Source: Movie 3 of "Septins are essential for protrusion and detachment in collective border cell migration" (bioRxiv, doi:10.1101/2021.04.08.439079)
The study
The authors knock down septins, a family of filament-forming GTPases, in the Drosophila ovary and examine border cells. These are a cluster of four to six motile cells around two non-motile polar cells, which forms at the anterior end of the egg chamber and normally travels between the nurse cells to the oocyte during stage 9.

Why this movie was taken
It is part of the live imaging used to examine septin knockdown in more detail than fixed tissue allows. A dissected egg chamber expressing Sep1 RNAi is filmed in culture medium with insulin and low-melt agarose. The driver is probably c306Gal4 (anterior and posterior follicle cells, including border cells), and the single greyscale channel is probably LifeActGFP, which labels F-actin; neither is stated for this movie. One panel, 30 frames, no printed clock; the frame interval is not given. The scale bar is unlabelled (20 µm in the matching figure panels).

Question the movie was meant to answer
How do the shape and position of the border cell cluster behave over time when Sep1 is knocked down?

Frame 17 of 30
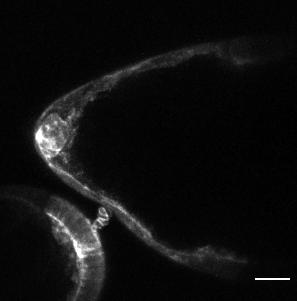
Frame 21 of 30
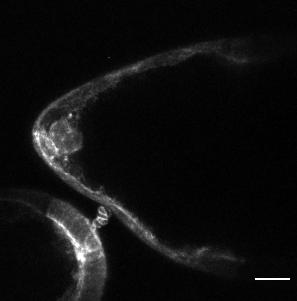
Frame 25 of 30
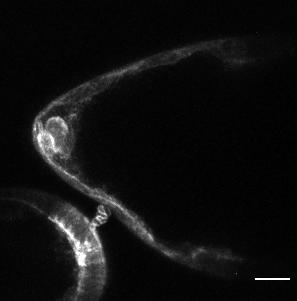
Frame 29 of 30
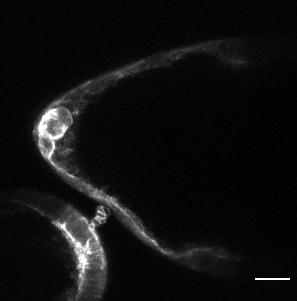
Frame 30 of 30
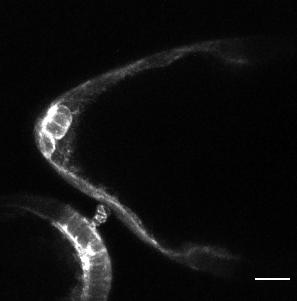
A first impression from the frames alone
The returned cluster is not seated as at the start: a thin outer layer now separates it from the chamber surface. Frames: in frames 1-16 the bright cortex of the body and tip cell forms the outer margin of the chamber. From about frame 19 a thin, dim, continuous arc runs around the tip outside the cluster. It is still visible outside the bright cells in frames 27-30, although the group is elongated along the tip again. Inference: the cluster may have completed basal release from the epithelium, with neighbouring follicle cells sealing beneath it, and then failed to invade. That would split 'never detached' into two steps and qualifies the notes' reading that the cluster ends close to where it began.

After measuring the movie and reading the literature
Stalled cell cluster ends slightly inside outer layer
In one movie, a septin-depleted border cell cluster that failed to migrate slides away from the tip of the egg chamber and comes back, and in the last four frames its upper part sits about one to two micrometres deeper beneath a dim outer layer than in the first eleven; whether it ever let go of the chamber's surface was not tested and cannot be told from one actin channel.

Border cells begin as part of the follicle epithelium, their outer (basal) side on the chamber's basement membrane. To leave they must give up that contact, break from neighbouring follicle cells and push between nurse cells. The first reader proposed that this Sep1-depleted cluster did the first and failed at the last. The decisive tests (a basement membrane marker, cell outlines, a z-stack, a matched control) do not exist in these files, so that cause is untested.

What is seen concerns one cluster and one excursion. As the cluster slides down and inward around frames 17-18, a dim continuous arc is left around the upper tip. On its return, in frames 27-30, the upper part lies deeper than in frames 1-11: four of four late frames exceed all eleven early ones in 18 of 18 measurement settings, with 7-11 of 11 angles displaced against 0-3 in early frames, and 0-2 of 9 on the lower flank. The shift is about 1-1.7 micrometres if the bar is 20. The late cluster is as bright as the early one, and drift, focus and saturation do not explain it.

Several measurements go against a clean story. Frame 15, before the excursion, is almost as deep as the end, and against frames 1-16 all four late frames stand clear in only 6 of 18 settings. The separation lapses in frames 25-26, where a bright strip occupies the margin. One cell stays near the margin while the rest is displaced. On the lower flank and at the tip cleft material already lay outside the cluster early. A layer thinner than about a pixel at the start cannot be told from none.

A pre-existing thin layer, uncovered as a motile cluster turns at the tip, fits the sudden gap-free arc and the different cells in view at the end. It does not explain why the arc is brighter than the adjacent wall (94 against 66). Basal release with closure by neighbours, or a cell entering the layer, remain possible.

Movie 4 shows no separation in 30 of 30 frames but is nearly saturated and never displaced, so it is a weak control.

The paper says only that such clusters 'never detached'. Figure 4N appears to combine about frames 1-13 and so omits the excursion; Figure 2 scores position only. Clusters that move in place without delaminating are known for slbo and shg (PMC9519887). What is left as new is the deeper seat in this one Sep1 cluster.

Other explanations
1. Basal release with neighbours closing beneath, then failed invasion (about 20%; first reader). FOR: late layer in 18/18 settings against frames 1-11; dark gap above the displaced cluster, frames 18-25; deepening begins before departure. AGAINST: one lower cell near the margin in frames 19-22; no closing front; frames 25-26 lose the separation; no basement membrane evidence. 2. The outer layer itself changes - a neighbour or a border cell flap enters it (about 15%). FOR: bright strip at the margin in frames 25-26; arc brighter than the adjacent wall. AGAINST: not followed as a cell. 3. Glare, saturation, drift or focus alone (about 5%). FOR: glare limits what can be said about the early layer. AGAINST: late cluster equally bright and saturated, landmarks steady, lower flank unchanged.

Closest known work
Nearest, opened: PMC9519887. slbo and shg mutant clusters fail to delaminate while their cells move back and forth at the anterior; guidance-deficient clusters move sideways before delaminating. Same: a motile, non-invading cluster at the tip. Left as new: Sep1 knockdown, and the deeper seat beneath a dim layer after the excursion (one cluster); no such return or separate basal step was seen in the passages read. Opened at keyword passages: PMC10335704, basement membrane stiffness and border cell speed; no failed-detachment return found. Not opened: PMC11338189, a protocol citing later work by Gabbert et al.; that later paper was not found by search and is unchecked.

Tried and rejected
A step at frame 19: rejected, deepening is already present in frame 15 (8/11 angles) and lapses in frames 25-26. Continuous separation of the whole cluster: rejected. No layer at the start: undecidable. Arc of the same brightness as the wall: rejected on re-measurement (94 vs 66); an earlier draft said otherwise. Drift, focus and saturation as whole cause: rejected. Movie 4 as a control: weak, saturated and never displaced.

